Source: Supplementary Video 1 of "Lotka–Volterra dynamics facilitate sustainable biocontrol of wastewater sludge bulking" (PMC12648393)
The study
The authors use long-term monitoring data from four German wastewater treatment plants, a laboratory microcosm experiment and direct microscopy to examine how Arcella spp., shelled (testate) amoebae, relate to the filamentous bacteria involved in sludge bulking.

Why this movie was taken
It is part of the direct microscopic observation of Arcella (Arcella hemisphaerica in the text) together with bacterial filaments. Samples came from a pond or from the aerated sludge of a treatment plant in Cologne Weiden, the latter enriched with cultured A. hemisphaerica from the same plant; which sample is shown here is not stated. Single panel, differential interference contrast at 600x (Nikon Eclipse 90i); no fluorescent marker or stain is described, so colours are not a readout. Arcella is the large rounded shelled cell, whose shell has an opening (aperture); the thin threads are bacterial filaments. Playback is sped up 4x; no clock or scale bar is visible in the frames provided, and the frame interval is not given.

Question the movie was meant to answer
What, if anything, happens between Arcella and the bacterial filaments around it, how, and over what time?

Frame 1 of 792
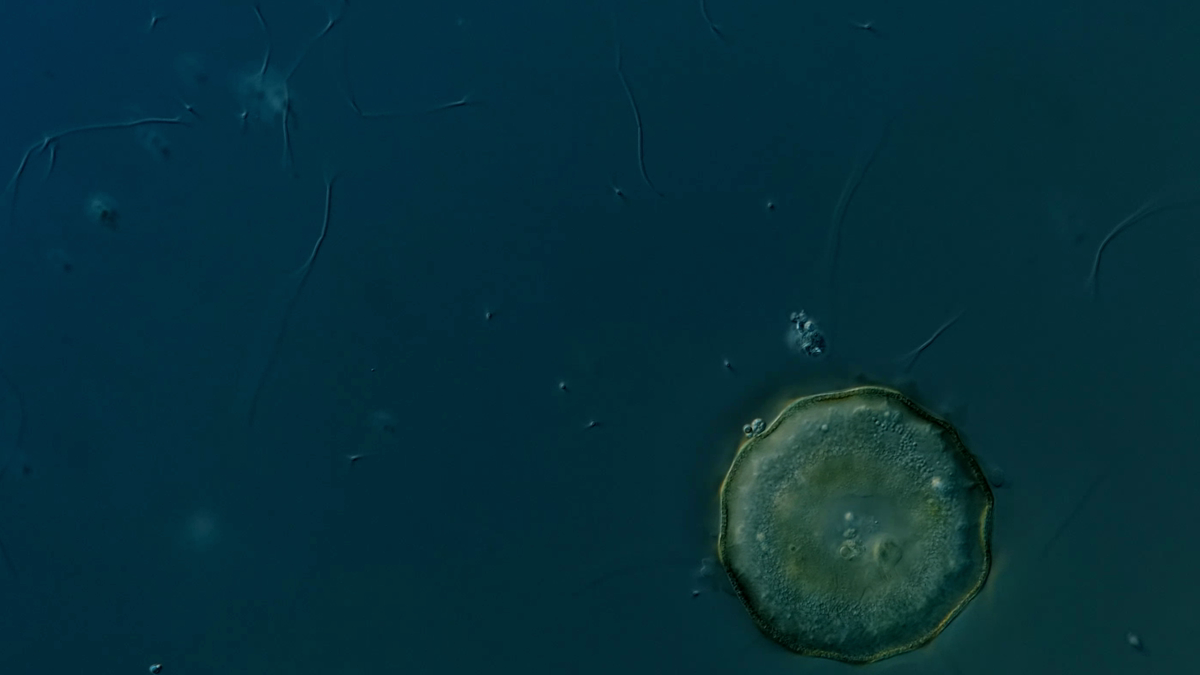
An Arcella cell sits among scattered bacterial filaments, a possible consumer beside possible prey, with no filament visibly being held or swallowed yet. In Arcella generally, one amoeba lives inside a proteinaceous shell that it secretes itself, anchored within by fine cytoplasmic strands. In shelled amoebae of this order, lobed pseudopods leave through the shell's single opening and serve both crawling and feeding (PMC8370470). Filaments pose a handling problem: being as long as the shell or longer, they resist engulfment by small grazers, and in sludge such growth hinders settling. The movie asks whether Arcella can seize such threads and pull them in, and how quickly.

Here the shell is seen face-on, with a scalloped rim, and granular cytoplasm fills most of it, so the cell looks well fed and active rather than shrunken or encysted. The round bodies near its centre are probably food or contractile vacuoles, and the paler middle probably overlies the aperture. Small blurred lobes already stand beyond the rim at two or three places, probably pseudopodia lying below the plane in focus. A short filament ends just outside the shell and a faint, out-of-focus thread reaches the rim beside one of the lobes; nearness alone does not show capture.

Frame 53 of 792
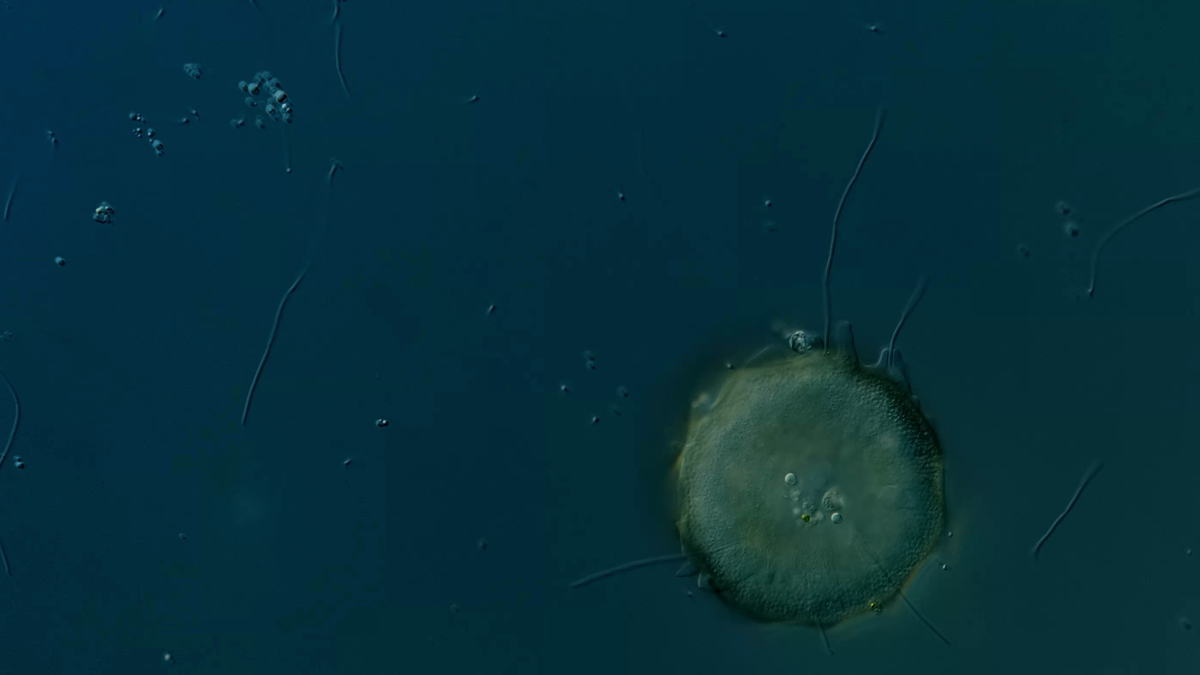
The Arcella cell is crawling and probing with lobose pseudopodia. Between the first and current frame its shell shifts by roughly a fifth of its diameter while most filaments stay put, so the cell is pulling itself along the substrate. Focusing down to that plane reveals blunt, clear lobes past the rim on several sides, so some may have been there already. In amoebae such lobes advance by actin assembly and cytosolic pressure, and retract by actomyosin contraction.

Filaments now meet the cell. The long one has hardly moved and the shell has come up to its end, whereas the short one has swung nearer and its base lies among lobes, suggesting adhesion and tugging. Another filament meets the opposite margin. None is shown shortening, so ingestion remains unproven.

A mid-shell focus showed the round aperture, vacuoles and a probable nucleus. My central "vacuoles" sharpen at the lower focus, so they sit near or below the aperture and may be food.

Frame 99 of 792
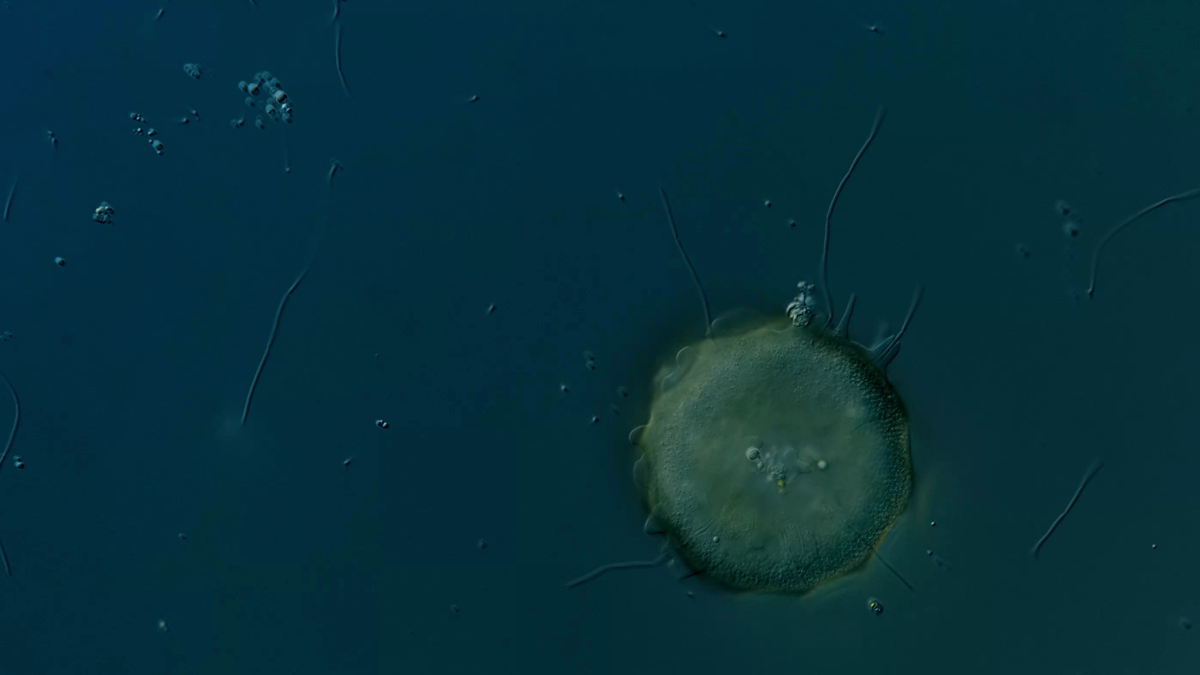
The Arcella cell keeps crawling and now draws in one filament while holding others and extending new lobes at its front. The shell advances by about a sixth of its diameter, with rounded lobes multiplying along the leading margin. Near the short filament, lobes narrow and gather around its base, probably gripping and contracting.

The best evidence is at the rear. There a straight filament passes under the rim and runs on toward the central bodies, and its free end moves farther than the shell itself, so its exposed length falls by about a fifth while a nearby granule stays put and is left behind. Dragging alone would keep that length constant, so the cell is probably pulling it in from below. A further filament comes into view against the front-side rim, perhaps tilted up into focus by the cell. The long filament's free end does not move, so its shorter exposed length reflects the shell advancing over it; the opposite filament only bends. Capture is thus better supported, but swallowing is not.

Inside, the central bodies rearrange, consistent with cytoplasmic streaming, and one grainy body fades, either leaving focus or changing as a vacuole.

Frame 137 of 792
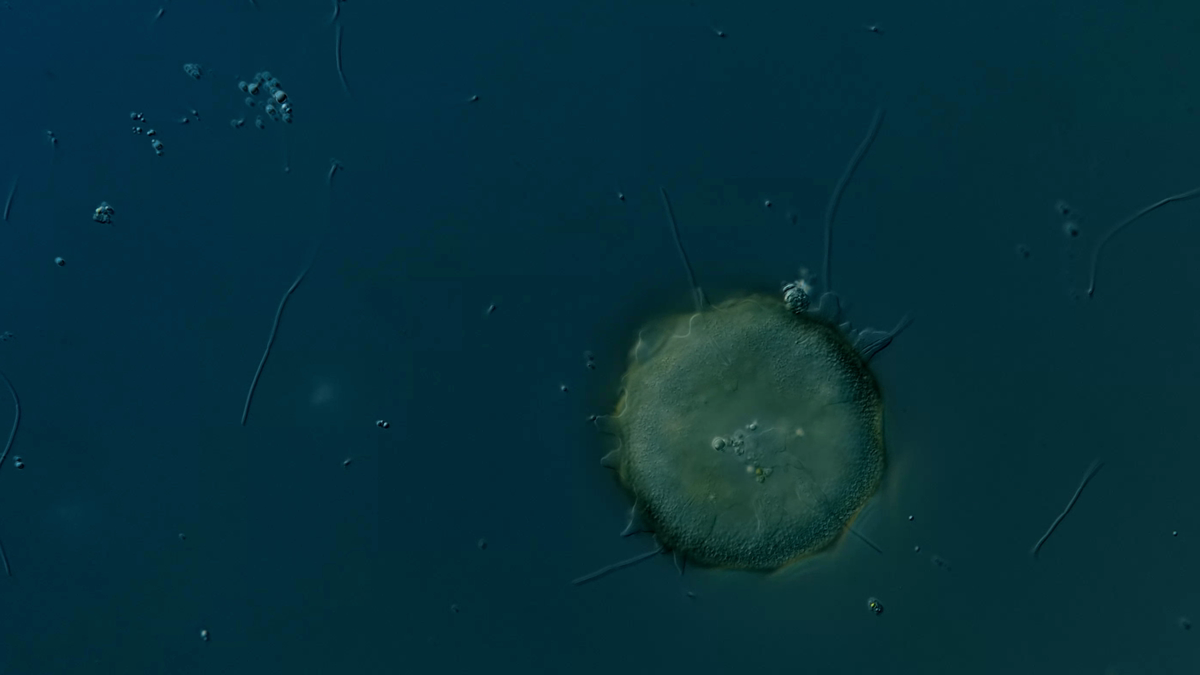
The Arcella cell is hauling itself forward on adherent pseudopodia and drawing several filaments taut. Its shell advances by about an eighth of its diameter, and along the leading margin several rounded lobes become narrow and pointed, the shape expected of lobes anchored at their tips and pulled by actomyosin contraction; retraction could look similar.

The short filament gives a strong sign of handling. Lobes fan out and taper around its base, and its free end swings down toward the shell, leaving less of it exposed. Tilting or rotation could explain this as well as inward pulling. The front-side filament and the opposite one lose their bends while their free ends barely move, suggesting tension at the base. The front filament continues as a fine line beneath the shell, perhaps toward the aperture. The rear filament keeps shortening: its free end again gains on the shell, and the exposed part falls by roughly another sixth, as expected if it is being reeled in steadily.

The long filament's far end remains fixed, so its shortening again reflects the shell's advance. The central bodies shift modestly, and no filament is seen entering a vacuole.

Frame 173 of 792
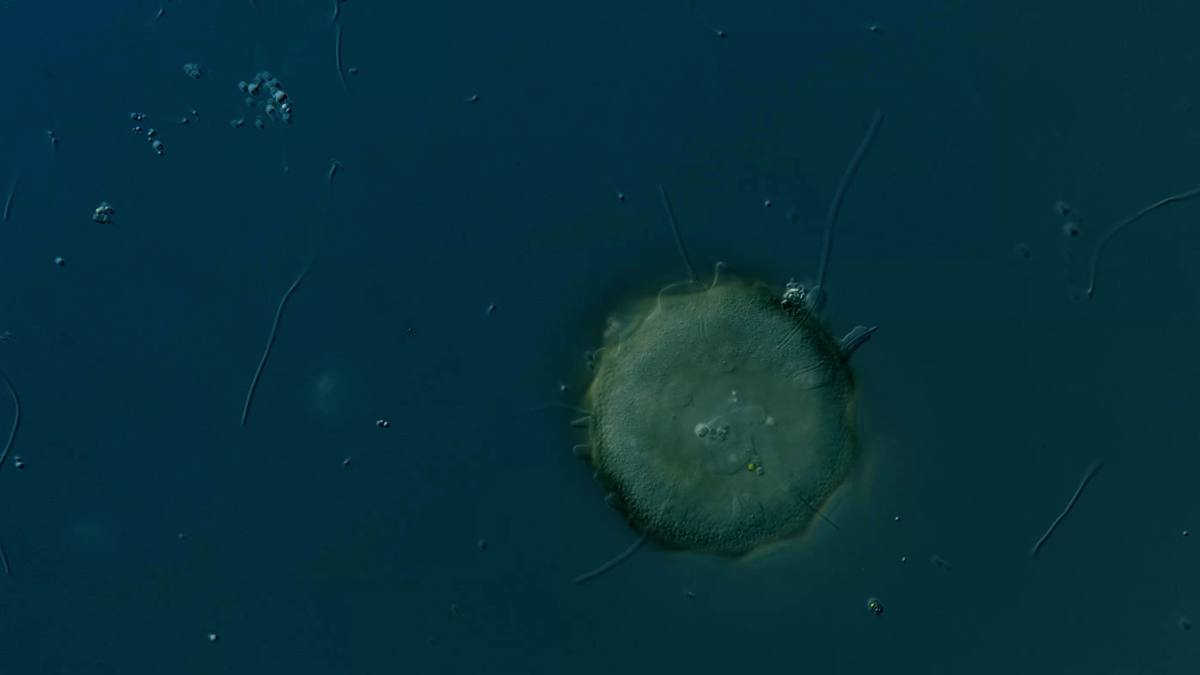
The Arcella cell keeps crawling at much the same pace while pseudopodia at several points work on filaments. Its shell advances by roughly a ninth of its diameter. Fresh lobes rise beside the front filament and one curves around its base, while pointed lobes farther along the leading margin shorten or are overrun, consistent with repeated extension, adhesion and contraction.

The short filament is now followed by a compact, tapering bundle of lobes that creeps outward along it. Its free end moves inward farther than the shell shifts, so the exposed part falls by roughly a third; attachment and inward pulling look likelier, though tilting still fits. Fine parallel lines appear inside the neighbouring rim, in line with the filaments outside, so they are probably hidden filaments or the pseudopodia lining them. At the rear, the straight filament shortens by about another quarter.

The opposite filament bends again, so the tension I inferred there was temporary at most. The long filament's base shifts slightly with the cell while its far end stays fixed. Near the central bodies a thin dark line appears; it could be a filament inside or below the cell, or a fold, so swallowing remains unproven.

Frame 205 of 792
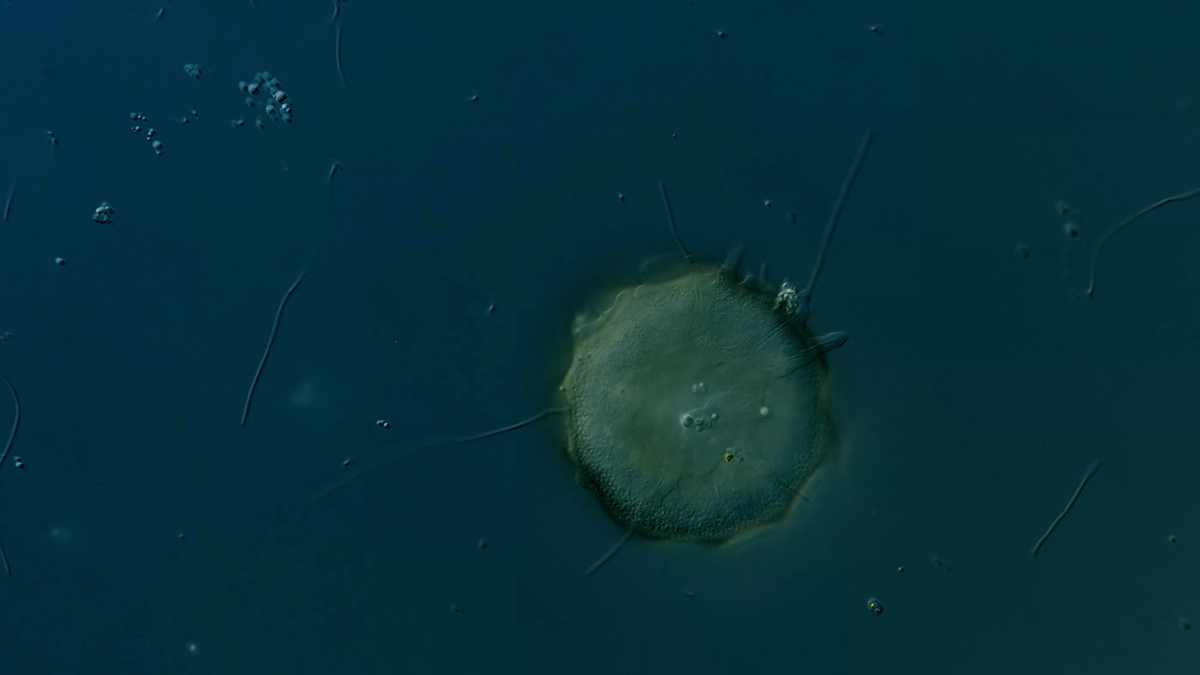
The Arcella cell now encloses the free end of one filament and reels others in, rather than merely crawling over them. The lobe bundle on the short filament creeps out to its tip and, within this interval, closes over it as one smooth, blunt sleeve. The filament can still be followed as a line inside the sleeve and on beneath the shell, so it has been wrapped by cytoplasm and not simply lost from focus. Whether membrane has sealed around it cannot be seen.

The long filament, whose far end had stayed fixed, straightens and slides lengthwise toward the cell, and the granule clump at its base moves inward with it. The opposite filament straightens too, and its free end approaches the cell against the direction of travel, leaving less exposed. Passive dragging with the shell would not pull both this way, so contraction of pseudopodia gripping their hidden parts is the likelier cause.

Meanwhile the shell advances by about a tenth of its diameter, and pointed lobes appear between the front and long filaments. Another long filament swings into focus at the side margin, where small lobes sit; contact is plausible. No filament visibly enters a vacuole.

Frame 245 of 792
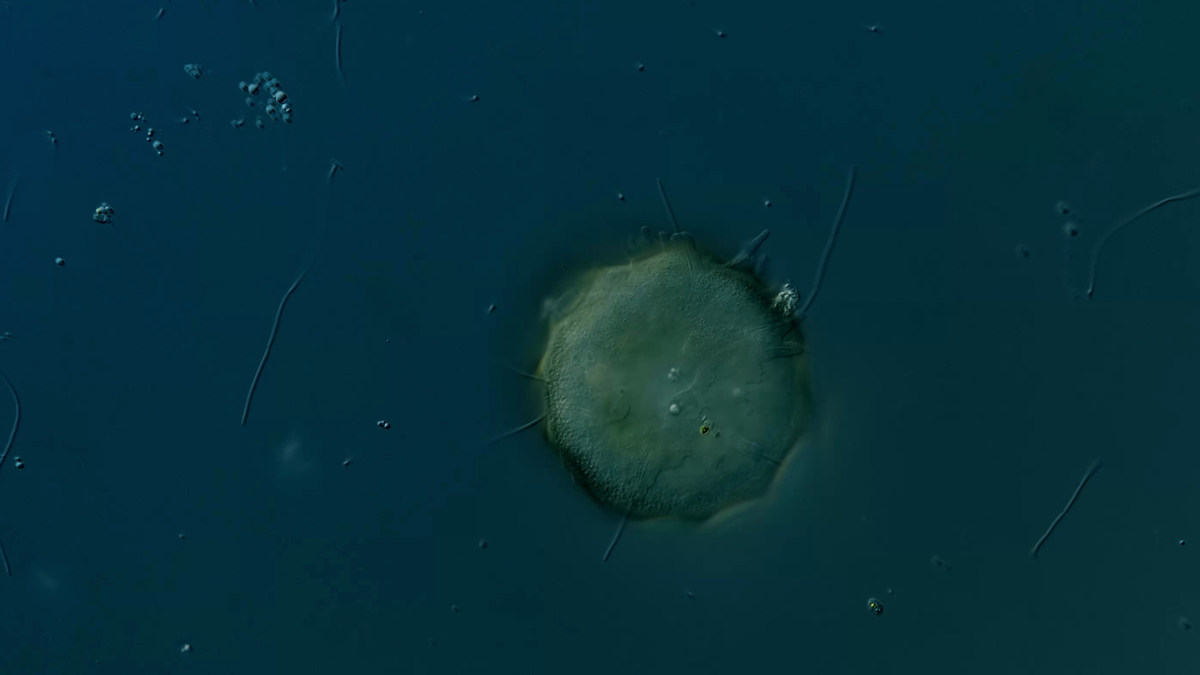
The Arcella cell is drawing in filaments at several points of its margin while creeping on. The long filament keeps sliding inward: its free end retreats along the filament's own line while the shell moves across that line, so the pull must come from beneath. The granule clump now stays put as the filament passes, so it is not firmly attached to it. The opposite filament also shortens, and the rear one has been drawn in until its outer end lies at or under the rim. The front filament is mainly overrun by the shell, with new lobes clustering at its base. The side filament loses most of its visible length, but it blurs progressively from its outer part, so tilting out of focus explains this better than reeling.

The sleeve around the short filament now retracts beneath the shell with the filament's line still inside it, as expected if the cell is carrying the wrapped thread inward. Beside it, one large pointed lobe grows between the front and long filaments, so pseudopodia evidently cycle independently.

A sinuous thin line now stands out beside the central bodies, with other wavy lines nearby. They could be filaments folded inside or beneath the cell, or membrane folds, so entry into a vacuole is still not seen directly.

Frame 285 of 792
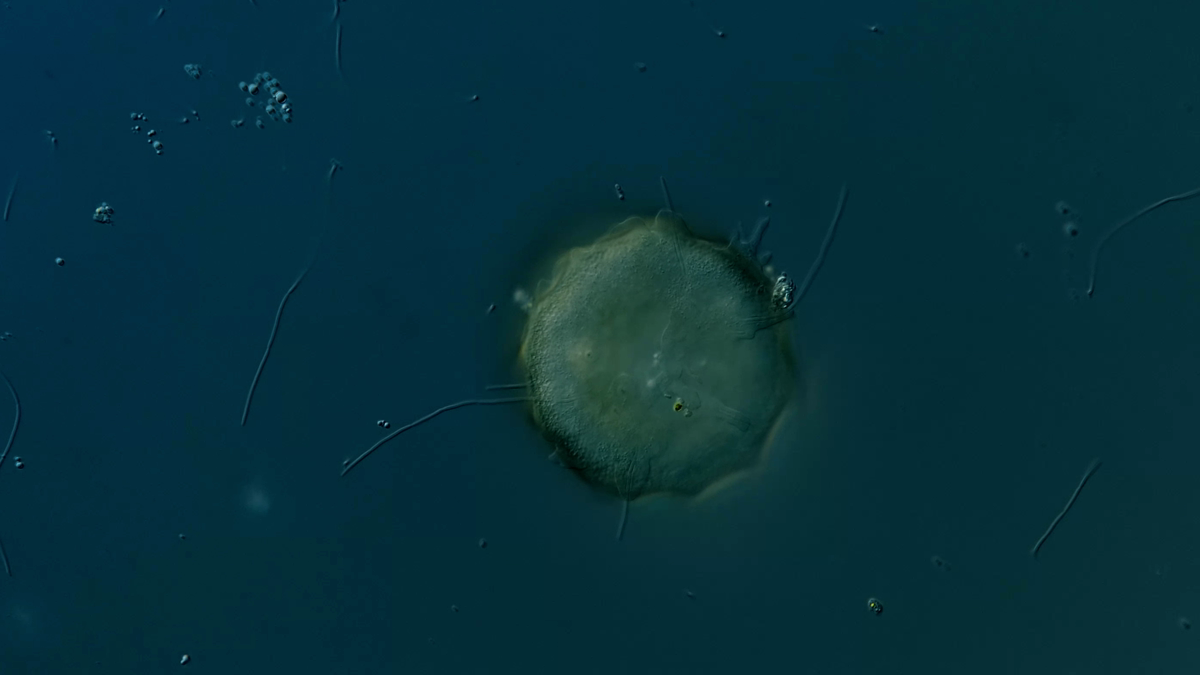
The Arcella cell now sheathes a second filament, this time beneath its shell. The rear filament's last free stretch, already drawn under the rim, sticks out of a cytoplasmic process with a split tip; the process slides outward along it until almost nothing protrudes. This repeats what happened to the short filament, so wrapping the trailing end looks like a regular step in handling.

The long filament's free end keeps sliding toward the cell, and fine lines run inward beneath the rim at its base, consistent with contracting pseudopodia pulling from below. The opposite filament, now itself trailing behind the cell, shortens slightly and swings as its base is carried along. The front filament's end barely moves while the shell overruns it, and a faint line continues under the cell toward the central region, probably the same filament nearing the aperture. On the flank, a filament comes back into view as a gently curved thread about three-quarters of a shell diameter long, so it had tilted out of focus and had not been swallowed.

Beside the long filament, the large pointed lobe gives way to several narrower ones, showing continued remodelling. Entry into a vacuole is still not visible.

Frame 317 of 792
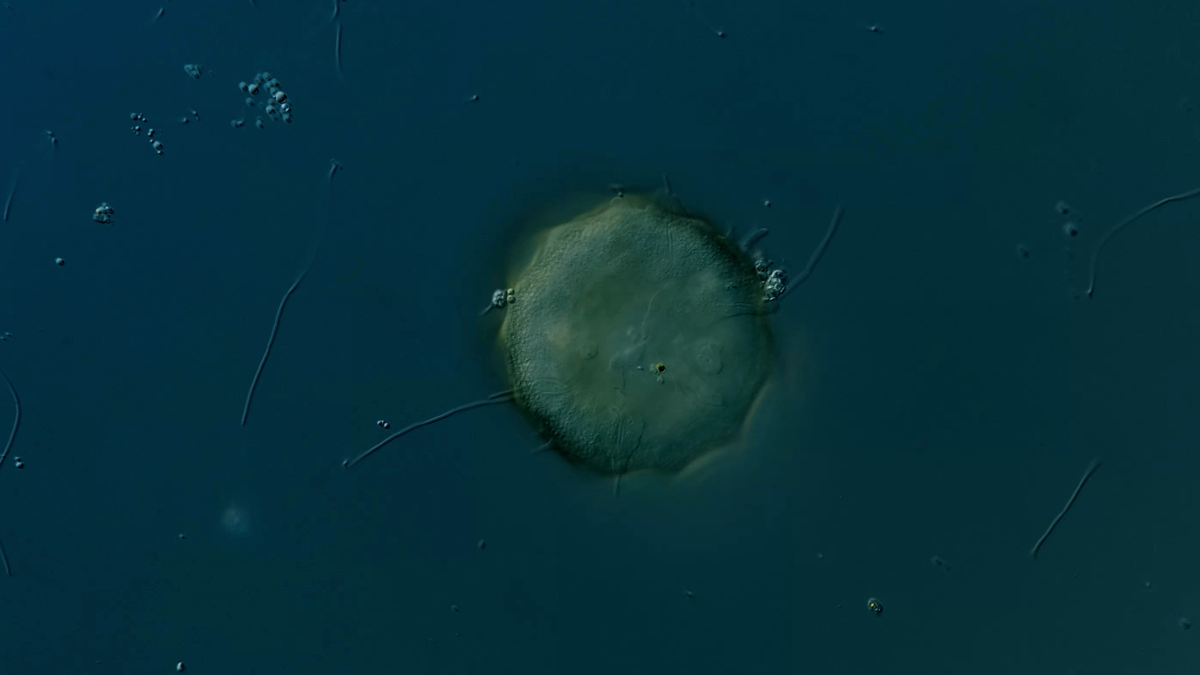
The Arcella cell keeps creeping forward, by about a tenth of its diameter, and continues to draw in filaments. The opposite filament, now at the trailing margin, adds to the evidence: its free end advances clearly farther than the shell, so its exposed part roughly halves. Fine lines converge beneath the rim at its base, as expected if contracting pseudopodia pull it toward the aperture, though tilting out of focus could contribute. The sleeve that had covered the rear filament becomes blunt-ended, with nothing protruding, then shortens inward and fades, as expected if the cell is hauling the wrapped thread in.

The long filament's free end also keeps moving inward, and its granule clump shifts along with the shell. By contrast, the front and flank filaments have nearly stationary free ends, so their shortening is mainly the shell overrunning them. Lobes at the front filament's base recede while one near the long filament bends, a sign of local remodelling.

A second particle clump sharpens and moves with the leading rim, probably stuck or pushed. Inside, a rounded body emerges that contains a thin wavy line. A filament folded into a new food vacuole would look like this, but so would membrane folds coming into focus, so ingestion remains unproven.

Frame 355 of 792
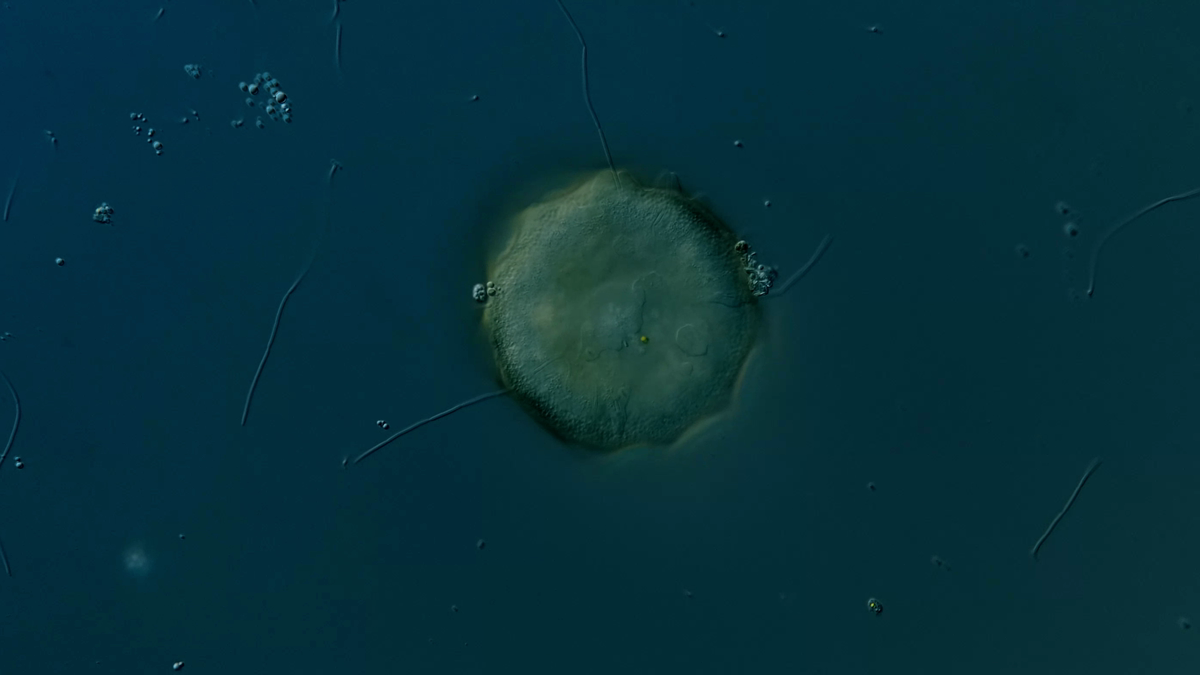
The Arcella cell has moved on by about a ninth of its diameter and has come up against a new long filament at its leading margin, adding to the threads it may handle. This filament appears abruptly about halfway through the interval, so it probably drifted or tilted into focus. It then hardly moves while the rim advances over its end, so contact is likely but pulling is not shown.

The long filament beside the granule clump still swings and slides inward, leaving less exposed, which fits continued traction from below. The remaining stub at the trailing margin disappears under the rim, either drawn in or tilted away. The flank filament's free end stays fixed. Several marginal lobes shrink, through retraction or because the shell covers them.

Inside, the rounded body loses its wavy line and becomes a smooth oval that travels with the shell, so it is more likely a vacuole or a retracting process than the nucleus. An irregular pale area nearby spreads and changes contour, suggesting moving cytoplasm or a changing vacuole. A filament entering the cell is still not visible.

